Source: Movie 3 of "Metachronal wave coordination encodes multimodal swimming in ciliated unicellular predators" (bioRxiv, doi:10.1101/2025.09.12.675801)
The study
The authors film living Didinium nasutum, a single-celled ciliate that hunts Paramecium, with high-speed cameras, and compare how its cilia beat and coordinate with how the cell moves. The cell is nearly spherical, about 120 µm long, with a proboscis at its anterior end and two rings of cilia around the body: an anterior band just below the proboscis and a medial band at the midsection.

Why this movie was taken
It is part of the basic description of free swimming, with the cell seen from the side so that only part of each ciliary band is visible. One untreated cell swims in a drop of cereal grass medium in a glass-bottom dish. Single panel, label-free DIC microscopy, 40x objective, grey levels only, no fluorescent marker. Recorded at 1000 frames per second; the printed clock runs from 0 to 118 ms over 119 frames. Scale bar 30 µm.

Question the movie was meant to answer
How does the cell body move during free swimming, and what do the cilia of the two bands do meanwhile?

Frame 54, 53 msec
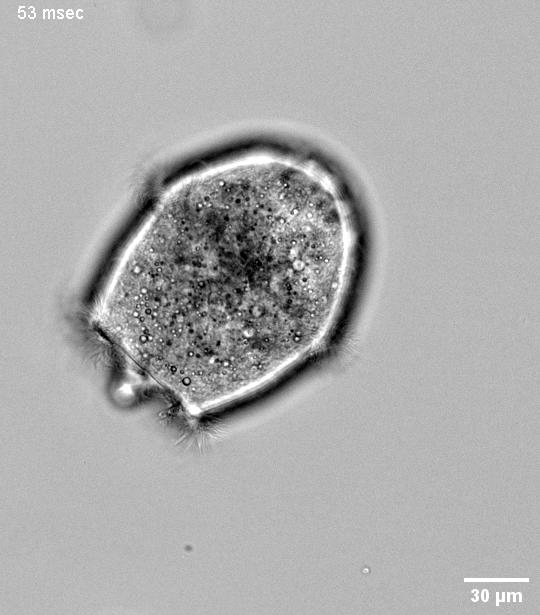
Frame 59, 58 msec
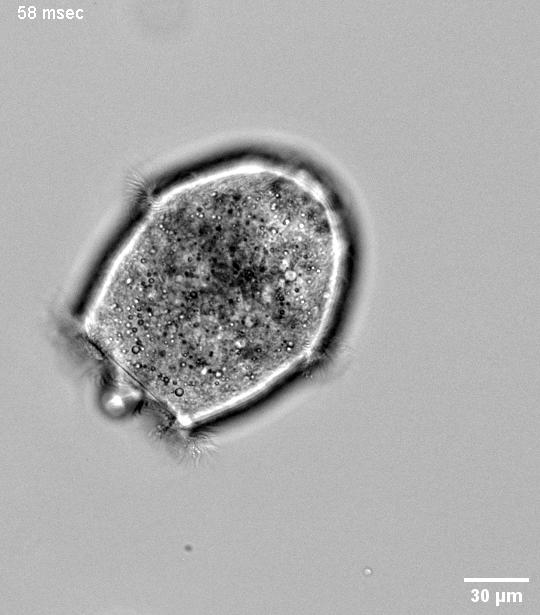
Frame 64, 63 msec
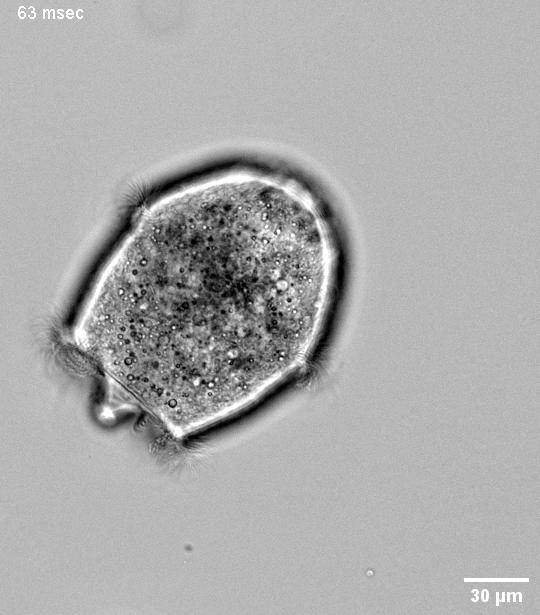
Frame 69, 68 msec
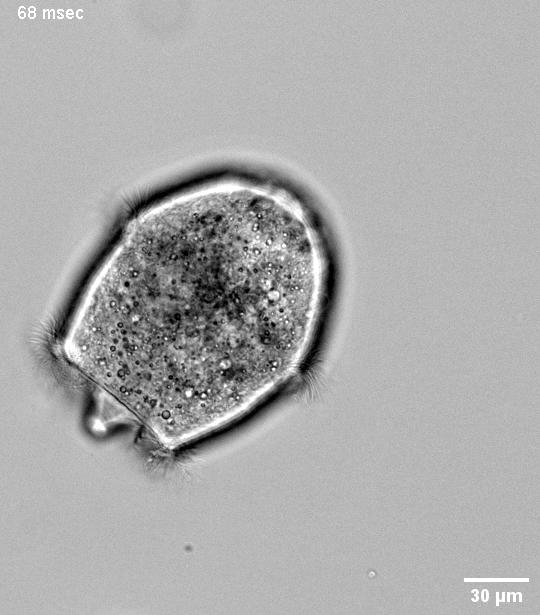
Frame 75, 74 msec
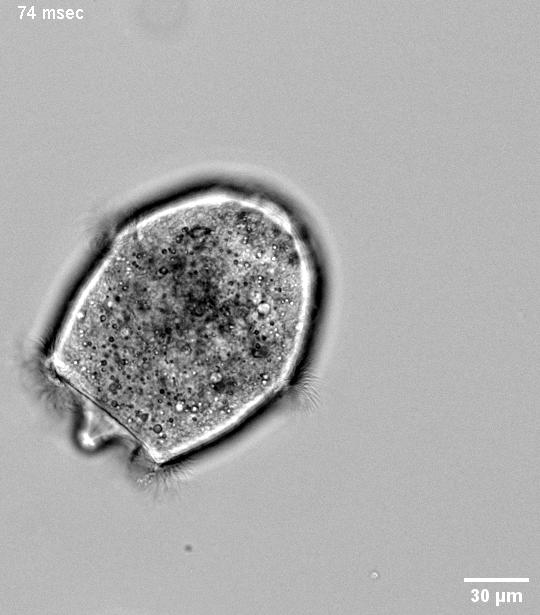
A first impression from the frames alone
One medial flank quickens its beat as the cell turns away from that flank. Seen in frames: forward fans on the flank away from the granule drift come at about 5, 30, 55, 77 and 98 ms, so intervals shorten from about 25 to 21-22 ms. The opposite flank repeats about every 27 ms. Most of the roughly 10 degree turn (about 7 degrees) comes after 58 ms. The anterior face and path rotate toward the slower flank, so the faster flank is on the outside of the turn. Inference: the cell may steer by a left-right difference in beat rate, with no reversal or stall. Caution: there are only four or five beats per flank, timed to 1-2 ms, and roll keeps bringing new cilia to each flank.

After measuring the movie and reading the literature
One-sided quickening may come from shifting focus
In one swimming Didinium, one flank seems to beat faster while the other seems to slow as the cell turns, but the cell is also moving through focus, which could produce both changes by itself, so the clip does not show steering by beat rate.

The decisive tests, a direct depth measurement and repeats in other turning cells, cannot be made from these movies. The count is one cell, with five beats on one medial flank and four on the other.

Didinium swims by sending metachronal waves round two belts of cilia. From the side, a flank shows sharply only where the focal plane cuts the belt. The first reader saw one medial flank quicken as the cell turned away from it and suggested steering by unequal beat rates.

The quickening is real in the pixels. Upper-left fans come at 6, 32, 56, 79 and 100 ms, and windowed fits rise from 38.5 to 46.5 Hz. The turn is real too: 3.1 degrees before 58 ms, 7.4 after, at constant speed. But the other flank is not steady. It slows from 40-43 to about 34 Hz, on few beats.

The steering reading meets a contrary case in the same movie. In the first half the inside flank is, if anything, the faster, yet the cell already turns the same way at 59 deg/s. The sign of the rate difference changes and the sign of the turn does not.

I favour a viewing effect, at about 55%. Waves cross the focal plane in opposite directions on the two flanks, so a cell moving through focus should show one flank speeding and the other slowing. The defocus halo does narrow all round and in-focus granules slow, worth some 11 um of depth if roll is constant, similar to what the flank phases ask for. The anterior band is also slower on the same side. The direction of the effect is inferred.

Several measurements do not fit. The early lead of the lower-right flank would need focus to move the other way, and the halo shows no such motion. Away from the posterior, halo narrowing levels off while the rate difference grows. The anterior upper-left flank does not quicken, and waves on the face are mixed.

A control matters here. In movie 4, one spinning cell seen end-on, opposite sectors differ by a median 5 Hz and by 12 Hz or more in 6% of 108 overlapping pairs, while a synthetic uniform wave gives 0.2 Hz. So natural unevenness of the wave, already described in the paper's Fig. 3, is a serious rival at about 25%.

The paper calls this clip straight swimming and does not compare flanks. Seen: opposite rate trends and a slight turn. Untested: their cause, and any link between them. Steering by flank beat rate keeps about 10%.

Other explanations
(a) Ordinary unevenness of the metachronal wave, as in the paper's Fig. 3, with no role in this turn: about 25%. For: in movie 4 opposite sectors differ by a median 5 Hz, at least 12 Hz in 6% of pairs, and this difference changes by at least 14 Hz over 50 ms in 9% of 90 comparisons; the method returned a median 0.2 Hz for a synthetic uniform wave and recovered an injected 12 Hz gradient. Against: the change here, about 14 to 16 Hz between 0-55 and 55-110 ms, is in the tail; one control cell, overlapping pairs.
(b) Steering by left-right beat rate: about 10%. For: UL is outside the turn, and the late rate difference (about 12 Hz) coincides with the fastest turning. Against: at 0-55 ms the inside flank is the faster (40.5-43 against 38.5 Hz) while the cell already turns the same way at 59 deg/s. That is 1 of 1 early windows against; the early lead is small on the all-angle fit.
(c) Timing noise: about 7%. UL is consistent at several angles; LR rests on four fans.
(d) Change of roll rate alone: about 3%. It would shift both flanks the same way.
The turn itself may be a helical arc rolled into the image plane (inference, untested).

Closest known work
Nearest, opened: the source preprint 10.1101/2025.09.12.675801. Same species; it already links one-sided irregularity of the wave to curved swimming. It differs in measuring phase and coherence in spinning cells, not flank beat rate in a turn. All that would be left as new is a rate difference between flanks in a free turn, and this clip does not establish it.
PMC8187229 (passages opened): simulated ciliated spheres follow helices under a prescribed metachronal wave; same turning without a left-right rate change; model only.
PMC8531007 (passages opened): Tetrahymena swims on helices in 3D; no flank rates.
PMC7617974 and PMC2781859 (search results only): Chlamydomonas helical navigation, and a phototaxis review; different systems.

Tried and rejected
Whole-cell segmentation for heading fails once the cell leaves the frame near 90 ms. Linear chirp overstates the LR fall; windowed fits are preferred. Face-wave timing depends on the strip, 18 to 29 ms or more, and is mixed, so it is not used as evidence. Anterior LR timing is ambiguous, with interleaved peaks and R2 0.26 to 0.52. UL-front halo fails at the frame edge late. First movie 4 spectra crashed, then failed quality control; a direction filter with synthetic controls replaced them. Movie 8 spectra were too weak. My earlier statements that narrowing is fastest late everywhere, and that face waves show no shortening, were too strong and are withdrawn.

